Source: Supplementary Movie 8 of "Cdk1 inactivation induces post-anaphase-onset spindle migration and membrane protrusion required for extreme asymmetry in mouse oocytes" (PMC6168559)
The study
The authors film live mouse oocytes, freed of surrounding cells, during meiosis I. They use drugs against cell-cycle regulators, microtubules and actin to study how the oocyte divides.

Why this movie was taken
It is the solvent control for the drug experiments. The oocyte, from a B6CBAF1 female, was treated with DMSO (0.2% final in the methods), the solvent for the inhibitors, from 6 h after germinal vesicle breakdown (GVBD). Red is H2B-RFP (chromosomes), green is SiR-Tubulin (spindle microtubules), and red-green overlap looks yellow. Grey is brightfield, showing the whole oocyte. Single panel: a maximum projection of the fluorescence (50 µm confocal stack, 3.5 µm steps) merged with brightfield. Frames are 5 min apart; the printed clock is hours:minutes after GVBD, from 07:00 to 11:25. The scale is not given for the movie.

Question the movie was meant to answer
In an oocyte given only the solvent, how do the spindle, the chromosomes and the outline of the oocyte change over time, and when relative to GVBD?

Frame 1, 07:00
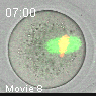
The mouse oocyte is a very large cell that must halve its chromosome number while keeping nearly all its cytoplasm. In meiosis I, homologous chromosomes paired as bivalents line up on an acentrosomal spindle, built from many microtubule-organising centres rather than centrioles. In work on other mouse oocytes, an actin network carries this spindle to the cortex; the APC/C then triggers destruction of securin and cyclin B1, separase frees the homologues, and an actomyosin ring cuts off a small polar body. Drugs in the companion movies disturb these steps; this DMSO-treated oocyte provides the normal sequence and timing.

At 7 h after GVBD the oocyte appears to be in metaphase I or late prometaphase. SiR-Tubulin marks a bipolar, barrel-shaped spindle nearly half the cell's diameter long, and H2B-RFP shows the chromosomes gathered in one band across its middle, with no separation. Some chromatin at the band's ends lies beyond the main microtubule mass, so these bivalents probably sit at the spindle's edge. The spindle is already off-centre and points along a radius, its leading pole just short of the cortex, so migration has probably been under way. The cortex is still smooth and round, with no bulge or furrow.

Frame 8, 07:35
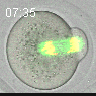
The oocyte has gone through anaphase I and begun to extrude its polar body, mostly within the last 10 minutes. Until about 07:25 it held metaphase while the spindle closed the gap to the cortex and shortened slightly, its inner end becoming blunter. Anaphase this soon afterwards makes metaphase I the better reading of the 07:00 state.

The H2B-RFP band broadens along the spindle axis at 07:30, while the oocyte outline is still round, and two separate sets are present at 07:35. Separase has therefore probably been activated and cut the arm cohesin holding homologues together. The spindle has also lengthened by about a quarter, almost entirely by its inner pole moving deeper, so spindle elongation probably adds to separation. A more sparsely labelled midzone of microtubules still bridges the two sets.

The cortex over the outer pole now bulges, with an indentation on each side, and the outer chromosome set is entering the bulge. Chromosome separation starts before the outline changes, so the anaphase spindle itself may be shaping the bulge: in other mouse oocytes, a spindle that migrates into the membrane after anaphase onset induces this protrusion (PMC7341875). Cortical softening and actomyosin contraction at the shoulders may help, though neither is labelled. Cytokinesis is not complete.

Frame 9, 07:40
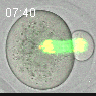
The oocyte is now pinching off its polar body, with one set of homologues inside it. Within 5 minutes the broad bulge has become a rounded lobe, and its base has narrowed by about a quarter. An actomyosin ring is probably constricting there and pushing cytoplasm outward; the oocyte has also flattened on that side.

The two H2B-RFP sets are over a quarter farther apart, mainly because the outer set moved outward, while the inner one moved only slightly deeper. Spindle elongation may be pushing the outer set, or the swelling polar body may be carrying it. A small chromatin piece now lies ahead of the inner set, at the pole, perhaps one chromosome that moved faster.

Midzone microtubules, more densely labelled than before, still run as a wide, unpinched band through the neck, so cytokinesis is incomplete. The neck lies nearer the outer chromosomes than the spindle's midpoint, keeping the polar body small. Its clear contents suggest that most granular organelles remain in the oocyte.

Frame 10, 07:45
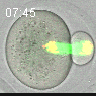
The oocyte's whole anaphase spindle is now sliding outward into the polar body. Both H2B-RFP sets moved the same way: the outer one advanced to just under the polar body's far cortex, and the inner one, with its small leading chromatin piece, followed by about half that distance, so the sets are about a tenth farther apart. The microtubule array as a whole shifts outward without getting measurably longer. Elongation would in any case push the inner set deeper, so another force must move the spindle, probably actin-based pushing or cytoplasmic flow into the polar body. In other mouse oocytes, the spindle speeds up about eightfold for roughly 10 minutes after anaphase onset (PMC7341875); this slide may belong to that phase.

The neck now crosses near the midpoint between the sets, so the off-centre position I noted at 07:40 was temporary. Sliding the spindle outward lets the furrow cut its midzone while the polar body stays small.

The midzone microtubules are about a quarter narrower at the neck, so the presumed actomyosin ring is now compressing them. They still cross it, and cytokinesis remains incomplete. Chromatin trails from both sets along the same spindle edge, perhaps from the last homologues to separate.

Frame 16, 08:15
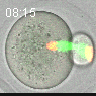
The oocyte has gone from anaphase into telophase, and its spindle is being dismantled from the poles while the midzone persists. The two sets drew apart by a little over a tenth more until about 08:00-08:05, then began to come back together, so chromosome separation is over. SiR-Tubulin fades at the poleward side of both H2B-RFP sets and then over most of the inner set, while staying dense between them. Falling Cdk1 activity probably favours this bundled midzone, as in other anaphase cells.

The small leading chromatin piece and the trailing chromatin have been gathered into compact sets. The outer set is pressed flat against the polar body's cortex and, from about 08:05, slips sideways, bending the spindle at the neck; perhaps the polar body is rotating.

The microtubule bundle narrowed at the neck until about 08:00, to about two-thirds of its 07:45 width, and has since held. The ring has probably met the compacted midzone, which still connects the cells, so abscission is not evident. The oocyte stays flattened on the side facing the polar body, still nearly a fifth shorter along the division axis than across it, so its cortex has not relaxed back to a sphere.

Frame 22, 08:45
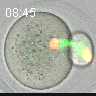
The oocyte has resumed closing the cytokinetic bridge, squeezing its telophase midzone into a midbody-like waist. The SiR-Tubulin bundle narrows gradually, most clearly after 08:30, and by 08:45 is about half as wide at the neck, so the halt I noted at 08:15 was only a pause. The presumed actomyosin ring probably tightens as bridging microtubules are lost or bundled more closely. Labelled microtubules still cross the neck, so abscission is not evident.

The spindle is also shortening. The inner homologues move toward the neck and the microtubules between them become shorter and narrower, probably by depolymerisation. This brings the retained chromosomes nearer the cortex, where the next spindle will be needed. A small chromatin tip projects poleward at 08:35–08:40, then is largely drawn back as the set becomes rounder and stays compact.

In the polar body, the chromosomes slip farther sideways and tilt, bending the bridge more, while its microtubules fan out from the waist toward them.

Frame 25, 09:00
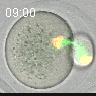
The oocyte is nearing the end of cytokinesis and appears to be starting to rebuild microtubules around the chromosomes it keeps. The SiR-Tubulin bundle at the neck thins by roughly another third, and on the oocyte side the midzone block becomes a sparser cone tapering into it, with the densest label at its tip. The presumed actomyosin ring is probably packing the last bridging microtubules into a midbody while others depolymerise. A thin strand still crosses, so abscission is not evident.

The retained homologues no longer stay compact: their set spreads and becomes lobed, with more SiR-Tubulin overlapping it, reversing the fading seen by 08:15. In other mouse oocytes, Cdk1 activity rises again without an interphase nucleus; that may be starting meiosis II spindle assembly here, though a tilted set could overlap more in projection.

The polar body's chromosomes slide on to one end and turn, still linked to the neck by a sharply angled microtubule fan. That link suggests the spindle half is pivoting about the anchored midbody.

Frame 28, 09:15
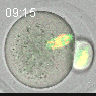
The oocyte is now assembling its meiosis II spindle directly from telophase, about 1 h 40 min after the homologues separated. By 09:10 SiR-Tubulin reappears on the deep side of the retained chromosomes, and by 09:15 it extends from both ends of a set stretched to about one and a half times its 09:00 length. This makes the projection explanation I raised at 09:00 less likely. The chromosomes are scattered along the new spindle rather than aligned, as in prometaphase II, and form no visible nucleus. Rising Cdk1 activity probably drives this: in other mouse oocytes, Cdk1 is only partly inactivated at meiosis I exit and quickly reactivated, which averts interphase (PMC4418673). Leftover midzone microtubules may contribute to the cortical end.

The microtubule bridge thins to a thread at 09:05 and is no longer continuous at 09:10; at 09:15 only a faint speck remains at the neck. Abscission may be finishing, but the membranes are not resolved. The polar body then slips slightly along the oocyte surface, perhaps freed from that tether, and the oocyte begins to widen again where it had been flattened. The polar body's microtubules dwindle as its chromosome plate turns and leaves the far cortex, with no comparable bipolar spindle.

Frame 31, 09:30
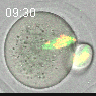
The oocyte is lengthening its meiosis II spindle and starting to gather its chromosomes toward the middle, as in prometaphase II. The SiR-Tubulin array grows to about a fifth longer than at 09:15, fastest in the first 5 minutes and mainly by its deep end extending inward, and the microtubules there become denser. Continued nucleation and sliding by motors such as kinesin-5 probably drive this, though neither is labelled.

Most chromosomes draw into a broad central cluster, but a small H2B-RFP piece stays near the deep pole, separated by a stretch of microtubules from 09:20. Another lies at the cortical tip by 09:30. These chromosomes probably lack stable attachments to both poles, so alignment is incomplete. The spindle still points at the cortex beside the polar body.

The oocyte surface over the cortical pole rounds outward as the polar body slips farther along it and becomes rounder. The polar body's chromosomes turn and spread toward the oocyte side; its microtubules persist without forming a clear bipolar spindle.

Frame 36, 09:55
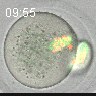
The oocyte is compacting its meiosis II spindle, so the elongation I described at 09:30 was transient. The SiR-Tubulin array stops growing by 09:35 and then shortens to about three-quarters of its 09:30 length. Both ends draw in, the deep one about twice as far, so the cortical pole backs slightly away from the surface. Microtubules probably depolymerise at the poles faster than sliding motors extend them, though the spindle tilting out of plane would also foreshorten it in projection.

The chromosomes are still in prometaphase II. The deep straggler moves outward and rejoins the others, which now form separate clumps along most of the spindle rather than a plate. Chromosomes at the cortical tip move around to the side facing the polar body and gather by 09:55 just outside the dense microtubules, so they probably lack stable attachment to both poles.

The polar body appears flattened against the oocyte, though part of it overlaps the oocyte's edge in projection. Its chromatin and microtubules spread lengthwise without forming a bipolar spindle.

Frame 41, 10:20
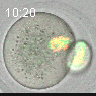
The oocyte is drawing its outlying chromosomes back onto the meiosis II spindle, but it has not yet formed a metaphase II plate. The H2B-RFP clump facing the polar body stretches toward the spindle around 10:05, then moves in and abuts the SiR-Tubulin array by 10:20. Kinetochore capture and microtubule pulling probably do this. The other chromosomes remain spread around a microtubule-rich interior, as in prometaphase II, probably while their attachments are still being corrected.

The spindle's shortening has slowed: it is only slightly shorter than at 09:55, but broader and rounder, so its poles are less distinct. Tilt toward the viewer could add to this in projection. It stays close to the cortex, keeping the next division asymmetric.

The polar body becomes rounder and beds against the oocyte, whose surface becomes visibly indented there, probably through mutual pressure inside the zona pellucida. Its chromatin stays elongated among diffuse microtubules, without a clear bipolar spindle.

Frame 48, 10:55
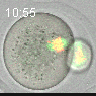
The oocyte is now congressing its chromosomes to the middle of the meiosis II spindle, passing from scattered prometaphase II toward metaphase II about 3 h 20 min after the homologues separated. The clump facing the polar body merges with the others by 10:30, baring the cortical pole's microtubules; the deep pole clears more gradually. By 10:55 the H2B-RFP mass spans only about 60% of its 10:20 length along the spindle, with SiR-Tubulin exposed at both ends, so the array again looks clearly bipolar. Correction of kinetochore attachments, helped by chromokinesins, probably drives this.

Alignment is incomplete: the central mass is still a thick cluster, and a small chromatin piece projects near the deep pole from 10:40 and looks almost detached by 10:55. It probably still lacks stable attachment to both poles.

The spindle's length has barely changed, so its shortening has ended, and it still points toward the nearby cortex. The polar body stays bedded against the oocyte, with irregular chromatin among diffuse microtubules and no comparable congression.

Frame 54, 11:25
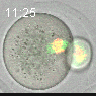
The oocyte has brought its last obvious straggler into the central chromosome group, reaching late prometaphase II or early metaphase II about 3 h 50 min after the homologues separated. The small H2B-RFP piece near the deep pole moves inward at 11:00 and joins the main mass by 11:05, leaving only a small projection. Its kinetochores have probably gained attachments to both poles, with chromokinesins perhaps helping to push it inward.

Progress then slows. The chromosomes form a thick, ragged band across the spindle that narrows little more, so a tight metaphase II plate is not established. SiR-Tubulin stays exposed on both sides, and spindle length and position near the cortex barely change, suggesting balanced forces. The sister chromatids do not visibly separate and no second furrow forms. In other mouse oocytes, Emi2 inhibits the APC/C to hold metaphase II until fertilisation, but this movie ends too early to show arrest.

The polar body keeps an irregular chromatin mass among diffuse microtubules, without a clear bipolar spindle.

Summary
The oocyte separates homologous chromosomes on a bipolar spindle near its cortex, keeps one set and discards the other in a small polar body. From 07:00 to about 07:25 it held metaphase I while the spindle closed on the cortex. Homologues were in two sets by 07:35, as the cortex bulged. By 07:45 the anaphase spindle, having elongated, had also slid outward, bringing its midzone into the neck and keeping the polar body small. A presumed actomyosin ring then squeezed the midzone, pausing around 08:00–08:15. Microtubules were lost from the poles first, and the bridge was no longer continuous by 09:10.

The retained chromosomes formed no visible nucleus. They spread at 09:00 and gained microtubules on their deep side by 09:10, probably as Cdk1 activity rose. The meiosis II spindle lengthened until 09:30, shortened with scattered chromosomes, then gathered them into a thick central band by 11:25: late prometaphase or early metaphase II. Neither a tight plate nor arrest was shown.

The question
The movie answers this clearly for one oocyte's visible sequence, but partly for the start and end. Anaphase and protrusion begin about 7.5 h after GVBD, 1.5 h after the solvent was added: the outline is round at 07:00 and still round at 07:30, when the chromosome band broadens, and two sets and a cortical bulge appear at 07:35. An untreated oocyte in a companion movie reaches that stage at about 07:20, so the solvent causes no obvious delay or haste. A distinct polar body is present by 07:40. The oocyte stays flattened beside it until about 09:10, then widens again as the polar body slips aside. The spindle passes from barrel to elongated anaphase array to narrow bridge (09:00), which is no longer continuous by 09:10 as a second spindle assembles. Chromosomes scatter (09:55), then gather (11:25). Spindle assembly and most pre-anaphase migration precede filming. Abscission is unresolved, the ring and Cdk1 are unlabelled, and one control cannot show variation between oocytes.

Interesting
1. The anaphase spindle slides outward between 07:40 and 07:45 without lengthening overall, carrying both chromosome sets while the neck comes to cross near their midpoint. This could match the furrow to the midzone while limiting cytoplasm loss, as proposed from other mouse oocytes (PMC7341875). I am confident of the movement but not of its force. Acute actin or myosin inhibition at anaphase onset, with cytoplasmic flow tracking, would test it.

2. The meiosis II spindle elongates, then shortens by about a quarter between 09:30 and 09:55, with some chromosomes outside its dense microtubules. Pole depolymerisation during attachment correction could explain this, but tilt could mimic shortening. I am moderately sure. Three-dimensional length measurements with kinetochore and pole markers, then kinesin-5 or Aurora inhibition, would help.

3. The polar body keeps microtubules around its chromosomes but forms no clear bipolar spindle while the oocyte does. It may lack enough organising centres, Cdk1 activity or space. I am fairly sure of the difference, although projection could hide a small spindle. Imaging pericentrin and a Cdk1 sensor in both cells would test this.

